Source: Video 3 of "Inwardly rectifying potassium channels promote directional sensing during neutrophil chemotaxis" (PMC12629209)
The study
The authors ask whether inwardly rectifying potassium channels, and the membrane voltage they help set, matter for how neutrophils move toward chemical attractants. They use live zebrafish larvae, isolated primary neutrophils and a human neutrophil-like cell line.

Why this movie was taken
It is the basic voltage recording, without channel manipulation, in a neutrophil in the ventral fin of a 3-day-old larva given the attractant LTB4 (30 nM). Neutrophils express two markers: ASAP3 (middle, green), a voltage indicator that dims when the membrane depolarizes, and mCherry-CAAX (right, red), a membrane label used to correct for local differences in membrane amount. The left panel is the ASAP3/mCherry-CAAX ratio as a heatmap; a higher ratio means relatively hyperpolarized, a lower one relatively depolarized. No color key is shown; warm colors presumably mean high. Confocal z-stacks projected to 2D, 15 s apart; printed clock 45 to 210 s. Scale bar 10 µm. The attractant direction is not marked.

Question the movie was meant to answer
Is membrane voltage the same across a migrating neutrophil, and does it change over time as the cell changes shape and moves?

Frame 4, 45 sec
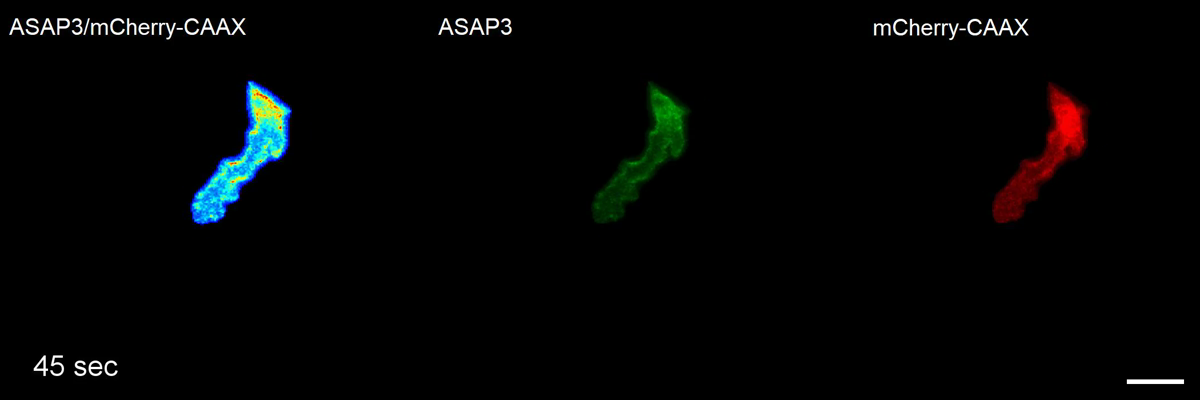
This is a single neutrophil in fin tissue, a cell that crawls by pushing out actin-rich protrusions at its front while myosin contracts and retracts the rear. LTB4 acts through a G protein-coupled receptor whose signals, known from other work to include PI3K and Rac, bias where protrusions form. Potassium channels, including inward rectifiers, help hold the membrane negative inside by letting potassium leak out down a gradient the sodium-potassium pump maintains; depolarizing conductances oppose them. The experiment asks whether that voltage is uniform over a moving cell and whether it shifts as the cell changes shape.

The neutrophil is already strongly elongated, nearly 30 µm long, with a broad angular end, a bent narrower middle with an uneven outline, and a rounded far end. ASAP3 and mCherry-CAAX are both strongest toward the angular end, so more membrane probably lies in the projection there, but the ratio is also highest near that tip. The membrane there therefore reads as relatively hyperpolarized, and most of the body and the rounded end as relatively depolarized, with small high-ratio patches along the middle. The low-ratio rim is probably an edge effect of weak signal. One frame cannot show which end leads, nor give absolute voltage.

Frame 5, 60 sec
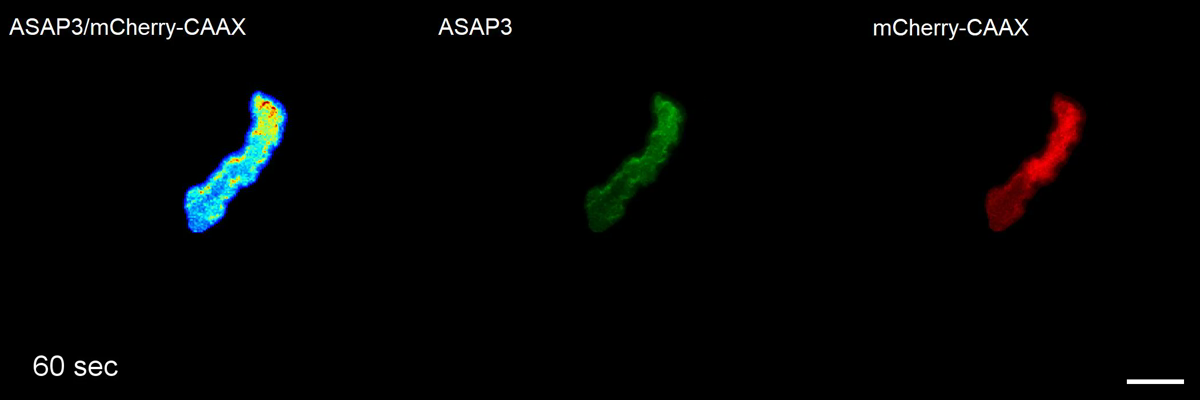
The neutrophil now shows its polarity: the rounded end is probably the front and the angular end the rear. The rounded end has pushed forward by about 1.5 µm and broadened, while the angular end has drawn in by a similar distance, losing its sharp corners and narrowing. This matches actin-driven protrusion at one end coupled to actomyosin contraction at the other, although neither is labelled. The brightest mCherry-CAAX signal has also spread toward mid-cell, as if the thicker cell body were being carried forward behind a thinner front.

The voltage pattern persists through this change. The advancing end keeps a low ASAP3/mCherry-CAAX ratio, so it reads as relatively depolarized, while the high-ratio region at the retracting end has become more continuous, suggesting a relatively hyperpolarized rear. Local differences in channel activity could produce this, but unequal distribution of the two markers remains possible. One 15 s step does not establish sustained migration.

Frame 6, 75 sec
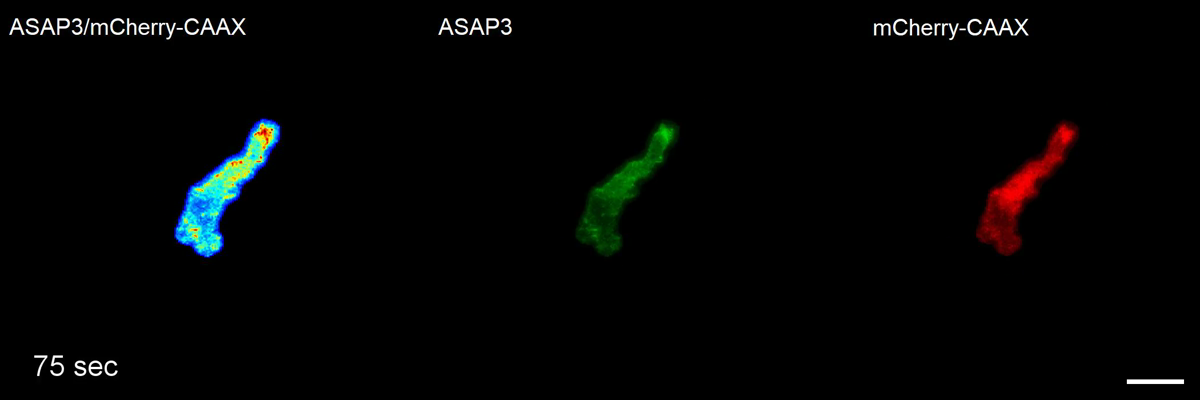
The neutrophil is now clearly crawling, which confirms the front and rear assigned earlier. The front has advanced about 4 µm and the rear has followed by about 5 µm in 15 s, more than twice the previous step. The leading end has split into two blunt lobes, probably competing actin-driven protrusions of the kind neutrophils use to explore direction in tissue. The rear has narrowed into a slender tail resembling a uropod, consistent with myosin contraction, and the brightest mCherry-CAAX signal now lies mid-cell as the body moves forward.

The voltage gradient moves with the cell: the ASAP3/mCherry-CAAX ratio remains highest at the tail tip, now concentrated there, and lowest just behind the lobes, so the front still reads as relatively depolarized. It is not uniform, however. The mid-body ratio has risen, and small high-ratio spots have appeared near the lobe junction. These could be local hyperpolarization, but ASAP3-rich membrane folds or vesicles, or movement between the two channel exposures, could also produce them.

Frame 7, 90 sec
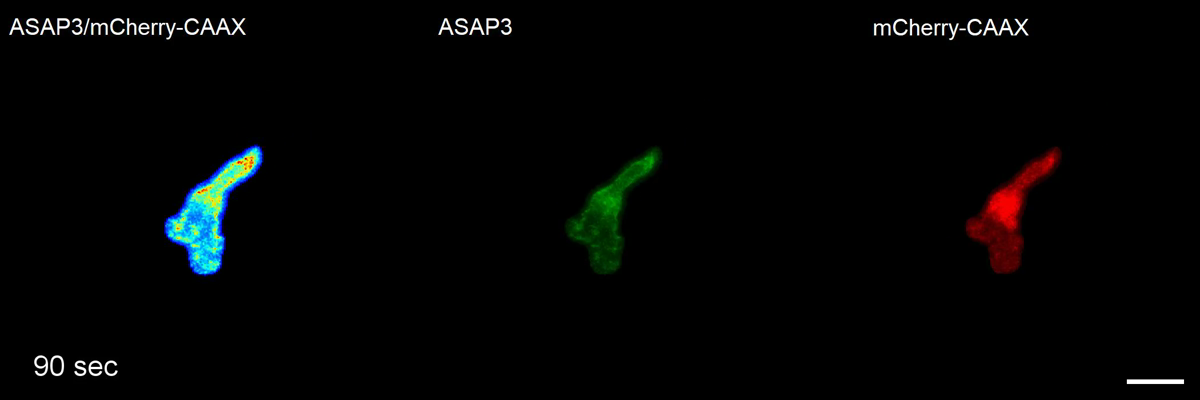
The neutrophil is still crawling, with its front now pushing in two diverging directions. The forward lobe has lengthened by about 3 µm while the other has extended sideways by about 2 µm, so neither has won and the cell has not committed to a turn. Probably each has its own actin-building signals. The rear follows by about 5 µm, faster than the front, so the cell shortens, as expected if myosin is contracting the tail. The mCherry-rich region has moved forward and become compact at the base of the lobes, probably the thick cell body gathering behind the branch point.

The voltage gradient persists: both lobes have a mostly low ASAP3/mCherry-CAAX ratio, reading as relatively depolarized, while the tail remains high. Protruding in two directions has therefore not visibly split or reversed it. The lowest ratio lies around the front of the cell body, however, where internal mCherry-labelled membrane could exaggerate the apparent depolarization. The small high-ratio spots in the lobes have shifted, and remain ambiguous.

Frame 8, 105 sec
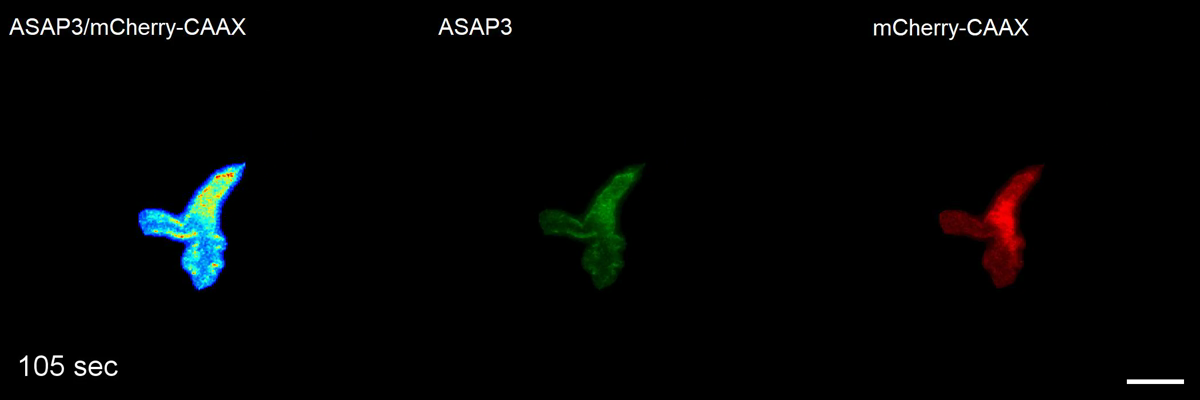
The neutrophil is now building two fronts at once. The side lobe has grown by about 5 µm into a narrow arm, outpacing the forward lobe, which advanced about 3 µm and became more irregular and tapered. Both are probably sustained by local actin assembly. The tail tip has followed by about 4 µm and sharpened to a point, probably because myosin contraction is pulling it off a last attachment. The mCherry-rich body stays behind the branch point, so the cell still has not chosen a path.

Both arms have a low ASAP3/mCherry-CAAX ratio, so the new arm also reads as relatively depolarized, while the tail and rear body stay relatively hyperpolarized. Much of the mCherry-rich body now has an intermediate to high ratio, and the low-ratio arms are mCherry-poor, which weakens my suggestion that internal mCherry membrane produces the low reading. High-ratio stripes along the side arm's base match lines of ASAP3, so they could be local hyperpolarization or a surface edge where ASAP3 is enriched.

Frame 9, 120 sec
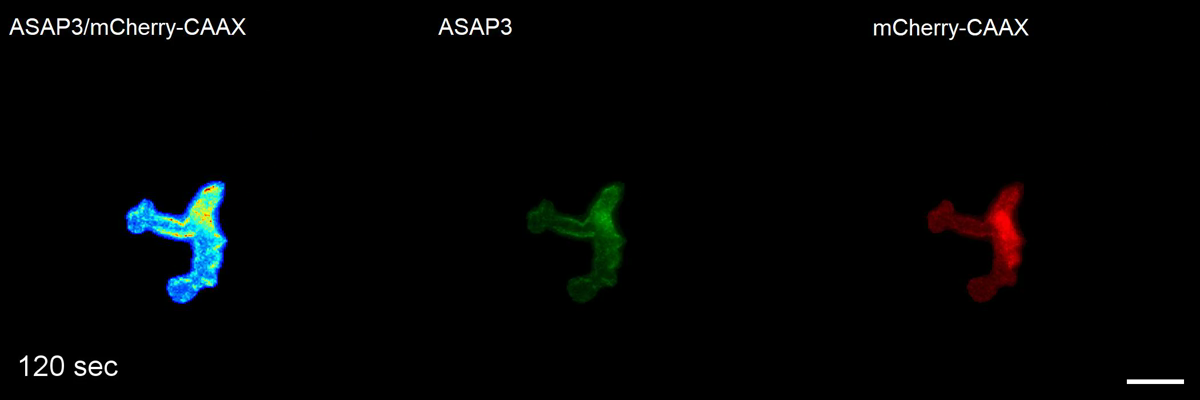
The neutrophil is still stretched between two fronts, but its body is starting to favour the forward one. The mCherry-rich cell body has moved past the branch point into the base of the forward arm, while the side arm stays thin and mCherry-poor. The forward arm has narrowed and bent, pushing out a rounded knob by about 4 µm. The side arm advanced only about 2 µm, its tip widening and starting to fork. Knobs on narrow necks suggest protrusions spreading beyond tight gaps in the tissue, or blebbing. The tail followed by about 5 µm and its point became blunt, as expected if a last attachment released.

Both knobs have a low ASAP3/mCherry-CAAX ratio, so the newest protrusions read as relatively depolarized while the shortened tail stays relatively hyperpolarized. Both markers are weakest in the knobs, however, so thinness could exaggerate their low reading, as it probably does at the cell's rim. The body's ratio is high behind the branch and low ahead of it at similar mCherry brightness, so that brightness alone does not explain the gradient. High-ratio lines now follow both sides of the side arm's shaft, favouring an effect of its side walls seen edge-on, though local hyperpolarization remains possible.

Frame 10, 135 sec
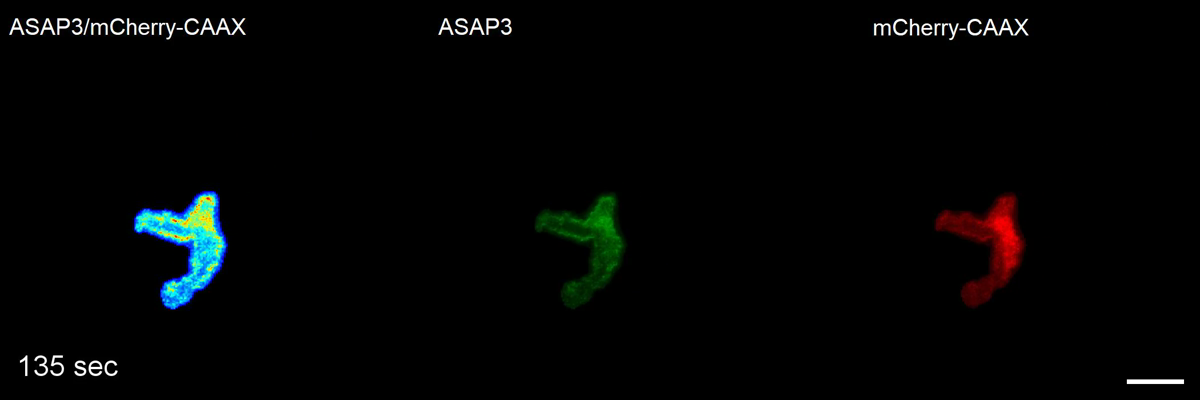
The neutrophil has started to give up its side arm: this front has stopped advancing and drawn back about 1.5 µm, losing its forked, widened tip, while the forward knob still gains 1 to 2 µm. This fits competition between fronts, with actin assembly probably fading in the mCherry-poor arm as the body commits to the other. The forward arm's neck has widened and its sharp bend has smoothed into a curve, as if the body were pressing through. The tail follows by only about 2 µm, so the whole cell has slowed, perhaps because the remaining side arm holds it back.

The retracting tip's ASAP3/mCherry-CAAX ratio has risen from low to mixed, but the forward knob's ratio has risen by about as much while still advancing, although it remains low, and the tail stays high. The rise is therefore not specific to the front that stopped. It could be a slight hyperpolarization of the whole cell, or thicker membrane overlap as both arms change shape. The retracting tip's narrowing also brings the arm's high-ratio side walls closer together, which could raise its reading without a voltage change.

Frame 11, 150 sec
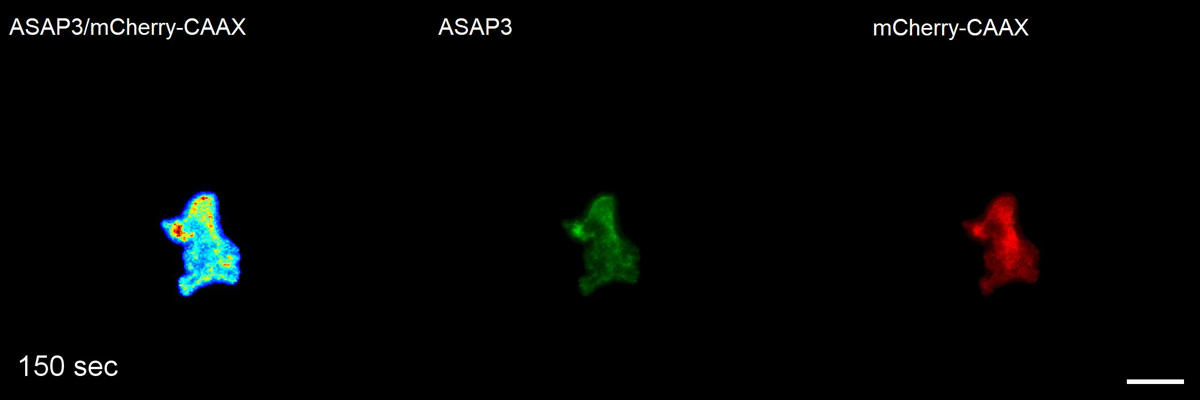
The neutrophil has reorganised its front instead of following the forward arm, so my earlier reading that it was committing to that arm was premature. The side arm has collapsed by about 4 to 5 µm to a pointed stub, and the forward knob has shrunk and drawn back about 3 µm. Meanwhile the outer side of the bend has bulged out by about 4 µm as a broad, mCherry-poor lobe. Actin assembly has probably shifted there, with myosin contraction helping to pull in the losing arms. The tail tip stays put, so the cell is redirecting more than advancing.

The stub now has the strongest high-ratio patch in the cell, consistent with relative hyperpolarization where a front retracts, and the shrinking knob's ratio has also risen. Both markers brighten in the stub, as expected if membrane piles up there. Piling up alone should largely cancel in the ratio, but thicker, brighter membrane or collapsing ASAP3-rich side walls could still raise it. The new lobe reads low to intermediate with high-ratio spots, so protrusion and relative depolarization match only loosely here.

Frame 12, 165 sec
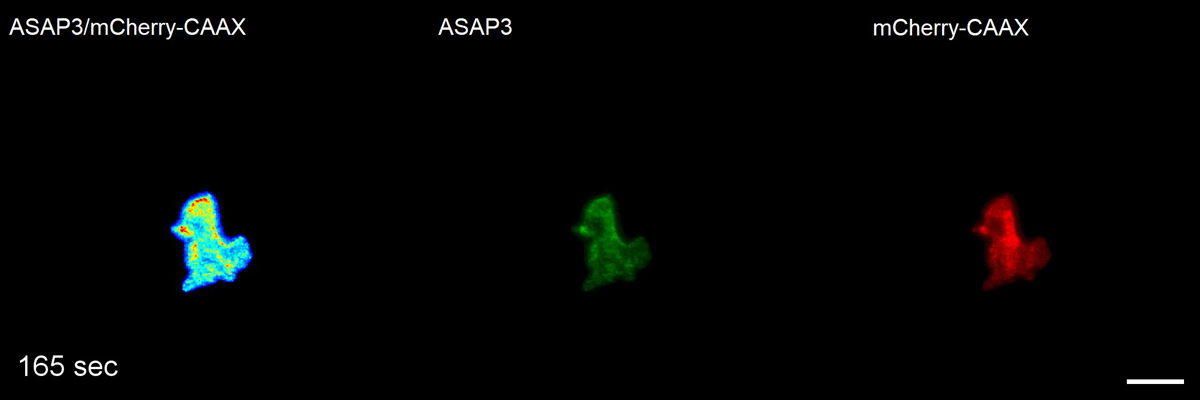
The neutrophil is now building its new front on the side opposite the old side arm, which supports a redirection rather than a brief bulge. Part of the broad lobe has pushed out by about 2 to 3 µm into a rounded, mCherry-poor knob, while the side stub shrinks by nearly 2 µm and the old forward knob flattens into a pointed corner. Actin assembly is probably concentrating in the new knob, although pressure-driven blebbing could also round it. The tail tip stays put and the bright mCherry body has barely shifted, so the cell has turned its front without yet carrying its bulk along.

The new knob has a mostly low ASAP3/mCherry-CAAX ratio, with the earlier high-ratio spots now at its base, so it reads as relatively depolarized. The old forward corner, which is no longer advancing, reads about equally low, so a low ratio does not by itself mark active protrusion; both places are thin and weakly labelled. The tail forms a more continuous high-ratio arc, and the stub stays high. A high-ratio strip has also appeared along a stationary flank, so a high reading does not require retraction; an ASAP3-rich side wall could explain it.

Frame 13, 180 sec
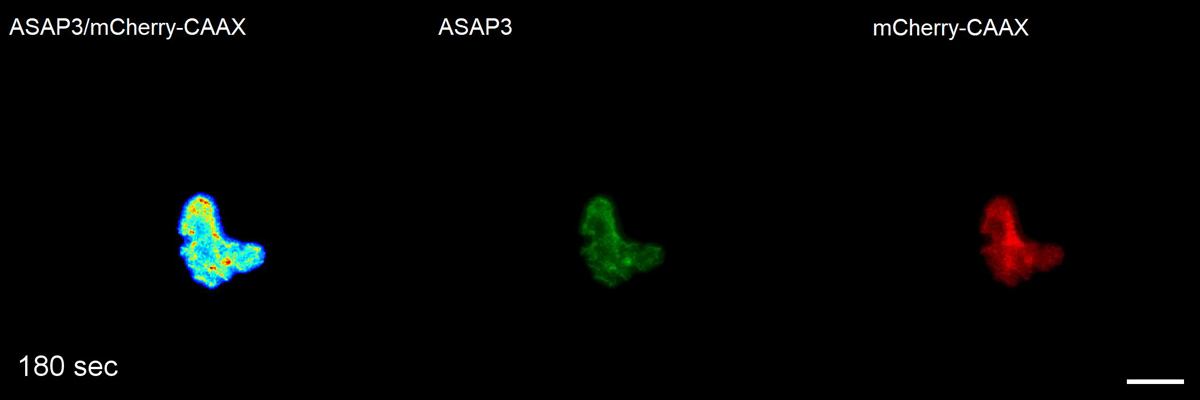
The neutrophil is consolidating its new front and clearing away the old ones. The knob has advanced by about 2 µm into a blunt arm continuous with the body, so it now looks more like sustained, probably actin-driven protrusion than a transient bleb. The side stub has been absorbed, leaving a shallow notch, and the old forward corner has retracted by nearly 3 µm into a rounded edge, probably by cortical contraction. The tail tip remains in place and the mCherry-rich body has moved little, so the rear has still not followed.

The tail keeps a relatively high ASAP3/mCherry-CAAX ratio, though its arc is more broken. The stub's strong high-ratio patch has largely gone with the stub, fitting either a local retraction state or ASAP3-rich side walls that were crowded together there and have now merged into the flank. The advancing arm is mostly low to intermediate, slightly higher than the knob it grew from, and has a higher-ratio patch near its tip, so protrusion does not mean uniform depolarization. Intense spots at its base coincide with bright ASAP3, possibly folds or vesicles.

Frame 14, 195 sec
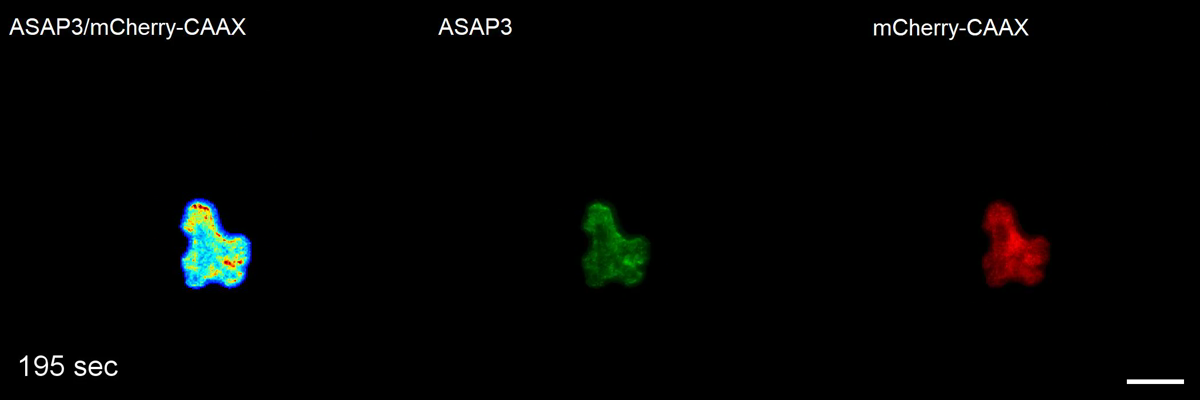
The neutrophil has not kept extending its new arm, so my reading of sustained protrusion was premature. The arm tip has pulled back about 2.5 µm while the arm has widened by roughly half, its flank pushing about 2 µm into the angle beside the old forward corner. That corner has drawn in to a notch, and a second, smaller lobe bulges beyond it. Actin assembly has probably spread sideways into a broader front, though the cell may simply be rounding up as cortical tension shortens the arm. The tail moves by only about 1 µm, so the cell is reshaping more than travelling.

The tail tip's high-ratio arc has strengthened, consistent with a relatively hyperpolarized rear even during slow movement. The smaller lobe reads mostly low, but the broad one is mixed, with strong patches where ASAP3 is bright. The edge between tail and arm also reads high, again perhaps a side wall. The rear's high ratio thus looks more consistent than the front's low one. The cell as a whole also reads higher than when it was stretched between two arms, which could be overall hyperpolarization, mCherry bleaching or simply a thicker, more compact cell.

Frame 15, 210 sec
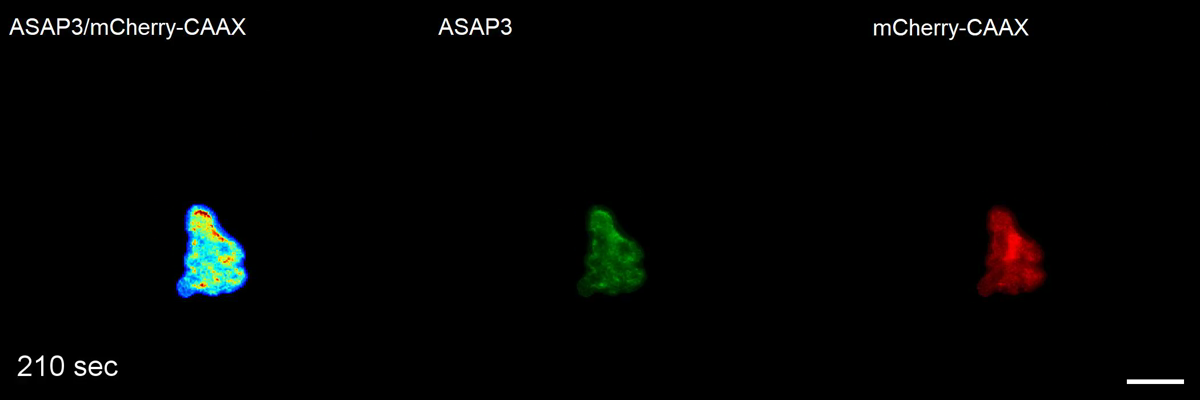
The neutrophil is shifting its leading activity again: the smaller lobe beyond the old forward corner has pushed out about 2 µm into a smooth, round knob, and the notch beside it has filled. The arm's shoulder has meanwhile drawn in by nearly 2 µm, leaving a wedge-shaped cell. The knob's smooth shape suggests a bleb driven by cortical pressure, although actin-driven protrusion remains possible. The tail follows by only about 1 µm and the mCherry-rich body barely shifts.

The knob has the most uniformly low ASAP3/mCherry-CAAX ratio in the cell, reading as relatively depolarized, while the tail-tip arc stays high. Both markers are weakest in the knob, so thinness may exaggerate its low reading, and ASAP3, a transmembrane protein, may also enter new membrane more slowly than lipid-anchored mCherry-CAAX. The edge between tail and arm has become more strongly high-ratio as the shoulder withdrew, though side-wall ASAP3 could contribute.

Across this movie, apparent voltage is neither uniform nor fixed: the rear stays high, low-ratio regions often but not only accompany new protrusions, and the whole cell's ratio rises after 120 s. One cell without channel manipulation cannot show cause.

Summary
A neutrophil crawls by pushing out its front, usually with actin, while myosin contracts the rear. Potassium channels help set the membrane voltage, which ASAP3 reports relative to mCherry-CAAX. The cell was elongated by 45 s, having grown its rounded end out of a compact shape in the file's earlier frames (0-30 s), and crawled rounded end first, its rear narrowing into a uropod-like tail (60-75 s). The front split into two lobes that became separate arms (75-120 s), while the mCherry-rich body moved to the branch point and into the base of the forward arm. The side arm stalled at 135 s and collapsed by 150-165 s. Rather than following the forward arm, the cell withdrew that too and built a new front on the opposite side (150-180 s). This broadened without sustained advance, and a smooth knob grew near the old forward corner (195-210 s). The tail mostly stopped following after 135 s, so the cell reshaped more than it travelled. The ASAP3/mCherry-CAAX ratio stayed high at the rear and was often low in new protrusions.

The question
The movie answers partly. Apparent voltage is not uniform: the rear reads relatively hyperpolarized and the front relatively depolarized at 45-120 s, most simply at 75-90 s. It also changes over time. The whole cell's ratio rose from 120 to 195 s as it became compact; mCherry bleaching or thickness could contribute. Local changes match shape only loosely: at 135 s the ratio rose about equally in the stalled side arm and the still-advancing knob, the retracting stub was very high at 150 s, new knobs read low (165, 210 s) but so did a non-advancing corner (165 s), and a stationary flank read high. The ratio map tracks ASAP3 brightness more closely than the two marker panels predict, so thin, dim protrusions may read too low. Judged from those panels, whose scaling is unknown, the tail is still highest, but the mCherry-rich body, not the front tip, is lowest. The ratio gives no millivolts, and one unmanipulated cell cannot show whether voltage drives shape or follows it.

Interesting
1. Ratio differences persist across a cell only about 30 µm long. Simple cable theory predicts that so small a cell should be nearly isopotential, so ASAP3 may partly sense local surface charge, or be unevenly distributed. In the study's random-migration movie (Video 4) the body reads lowest and both ends higher, so the pattern may depend partly on where mCherry accumulates. I am confident of the high rear here, unsure of its cause. Test: a voltage-insensitive ASAP3 variant, and recordings while voltage is clamped.

2. The mCherry-rich body entered the forward arm's base (120 s), yet the cell abandoned that arm (150 s). Body position may not settle the path; front signalling or tissue resistance might override it. In dendritic cells, microtubule loss in a protrusion triggers its retraction through RhoA (PMC7265309), a possible mechanism here. The sequence is clear, its cause is a guess. Test: label nucleus, microtubules, actin and surrounding tissue across many branching cells.

3. The smooth knob at 210 s contains mCherry but has a low ratio. It could be a bleb that ASAP3 enters slowly, a depolarized protrusion, or simply too thin for the ratio to correct fully. My confidence is low. Test: faster imaging with an actin reporter, and photobleaching recovery of both markers.

